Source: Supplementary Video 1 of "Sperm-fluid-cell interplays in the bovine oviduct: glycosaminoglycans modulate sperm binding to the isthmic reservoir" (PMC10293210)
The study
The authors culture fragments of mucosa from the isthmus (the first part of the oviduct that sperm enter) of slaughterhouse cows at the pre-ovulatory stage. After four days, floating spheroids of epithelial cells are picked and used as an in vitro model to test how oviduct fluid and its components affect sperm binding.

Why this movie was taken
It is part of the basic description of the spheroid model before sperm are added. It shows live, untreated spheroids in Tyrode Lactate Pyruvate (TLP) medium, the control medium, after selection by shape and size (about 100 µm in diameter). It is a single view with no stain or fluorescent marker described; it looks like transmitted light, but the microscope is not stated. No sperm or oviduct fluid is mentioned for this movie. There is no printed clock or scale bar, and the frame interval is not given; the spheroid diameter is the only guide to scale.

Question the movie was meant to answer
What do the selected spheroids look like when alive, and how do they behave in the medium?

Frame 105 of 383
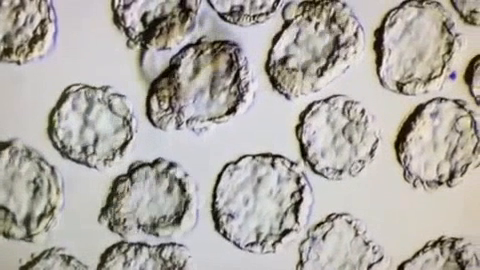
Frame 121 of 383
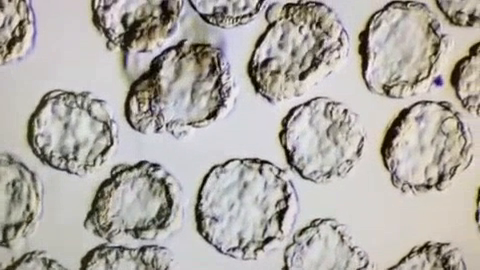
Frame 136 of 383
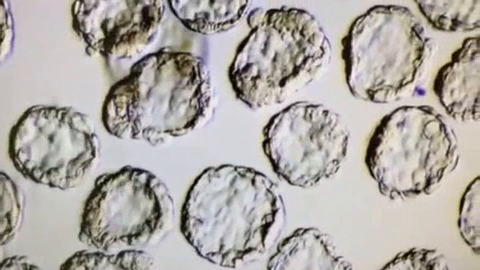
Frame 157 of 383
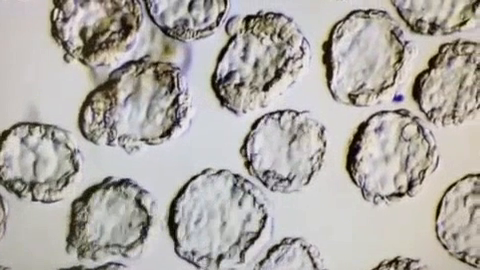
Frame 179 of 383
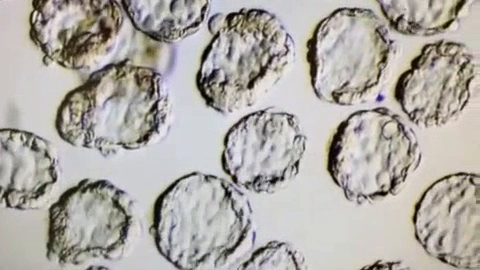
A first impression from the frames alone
A dark particle creeps along a nearly still sac, leaves the gap, and a dark patch then stays on that wall. Seen: the particle moves clockwise along the margin over about 92-213 while the sac hardly turns. It is gone from the gap by 219, and a dark patch lies on the nearby lower wall at 230 and is still visible in later close-ups, about 284-383. Established: oviduct cilia and mucus move particles. Inference: a non-rotating sac may still transport and retain material at its surface. The facing surface of the slowly counterclockwise sac below moves the same way as the particle, so that neighbour's rotation or the flow in the gap could have carried it instead. This matters for how sperm reach a surface.

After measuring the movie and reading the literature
A speck reaches a sac wall, then circles
In one movie, one small speck drifts between balls of cow oviduct cells and is lost from the gap just as a dark spot of similar size appears on the nearest ball's wall, and that spot then moves round a small loop about one and a half times instead of staying put.

This rests on one particle, one sac and one movie, and the tests that would name its cause (beads, stopped cilia, single sacs, depth) cannot be run here. Spheroids of cow isthmus epithelium carry cilia outside, and the authors show the movie because the spheroids move by ciliary beating. The first reader saw a dark speck pass along one sac, leave the gap, and a dark patch remain on that sac. The sequence is largely there, but the patch does not stay still.

With two neighbouring sacs registered, the upper one turned about 7 degrees counterclockwise and then about 16 degrees clockwise; the lower one turned about 43 degrees counterclockwise. Relative to the upper sac the speck moved almost 30 degrees clockwise along the margin by frame 213, slowing as it neared the pocket between three sacs. It was not rigidly carried by the lower sac, in whose frame it slipped backward. At first the speck and the upper sac turned opposite ways, as recoil from that sac's cilia would predict, but the sac later turned with the speck, so this clue is weak.

The speck is lost between frames 213 and 214, and a dark wedge appears on the adjacent wall in the same step. Relative motion in the file is refreshed only every tenth frame, so the handover itself is not seen. The wall was unmarked in 11 of 11 earlier key frames, and the darkening is the largest one-step rim change on either sac. Against identity, the step is about 8 pixels where earlier ones reached 4.3, and the colour changes from blue to brown-black. I think it is the same object, but that is an inference.

The patch then looped. With registration refined on the nearby wall, all four darkness thresholds gave a track in 18 of 18 key frames, turning about 540 degrees in all and closing its first circuit in about 100 frames, within about 8 by 10 pixels (11 by 14 by another method); fixed features moved at most 2.5 pixels. A darkest-pixel tracker failed in several frames. The loop is seen in projection: a ciliary eddy, debris on a strand, or a particle circling above or below the sac would all fit.

The paper does not mention it in the text and figures examined, and the second movie offers no test. Bead transport over cow oviduct and particle-trapping swirls in simulated ciliated tissue are known. What remains new is this single case on an isthmic spheroid. Inert beads filmed at full rate around single sacs, with and without beating cilia, would decide whether it is general.

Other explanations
1) Carried in the gap by neighbour B or by shared flow (the reader's own rival). For: B's facing surface moves the same way in the image. Against rigid carriage by B: in B's frame the particle slips backward, -111 to -100 deg, while closing from 79 to 58 px. Shared flow not excluded. 0.4 for the gap phase; untested for the loop.

2) Coincidence: particle leaves the focal plane and an unrelated wall structure darkens. For: abrupt colour change and an 8 px step. Against: same step, adjacent place, largest rim gain, and a wall structure would not be expected to loop. 0.15.

3) Compression artefact. True for the apparent instant jump; not for particle or patch, which persist through 12 and 18 refreshes. 0.05.

4) Particle circles just above or below the sac and is seen in projection. For: blue looks like a defocus colour (inference). Not excluded. 0.3.

5) Debris rocking on a mucus strand. For: thin strand in the gap. A closed loop in one sense, repeated, is less like simple rocking. 0.25.

6) Registration or focus makes the patch seem to move. Against: local registration, four thresholds and four fixed features agree. 0.05.

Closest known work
Nearest opened: PMC4832340 (passages): 2.8 um beads tracked over opened cow ampulla to measure particle transport. Same: passive particles moved over cow oviduct epithelium. Differs: flat tissue, ampulla, no capture or loop in the passages read. What is left as new: one particle lost from the gap between isthmic spheroids and a patch looping on one spheroid's wall.
Nearest mechanism, opened: PMC12779159 (passages): simulated cilia clusters make local swirls that temporarily trap particles; a model, not oviduct.
PMC5364668 (opened, passages): nasal spheroids, some rotating and some not although cilia beat; no particle track in passages read.
PMC11494963 (opened, passages): same spheroid model; movement attributed to cilia; no particles in passages read.
PMC10293210 (source, opened).
PMC5799192 (abstract; opened, search words found nothing): mucus swirls in bronchial cultures. PMC7200650 (abstract only): ciliary vortices on coral.

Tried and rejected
Blue-excess tracking lost the object after 213; darkness tracking in the sac frame was used instead.
Frame-by-frame speed: rejected, motion is refreshed every 10 frames.
Darkest-pixel tracking of the patch: unreliable, jumps to other dark structure in several key frames.
A fixed patch left behind: rejected.
Rigid carriage by B: rejected.
Recoil of A as proof of ciliary drive: weakened, since A reversed at about 163.
Rim-centroid windows as a motion control: poor, some windows on B drift by up to 3-4 px SD; fixed features on A were used instead.
A dark spot inside B, checked as a look-alike, shows no abrupt onset.

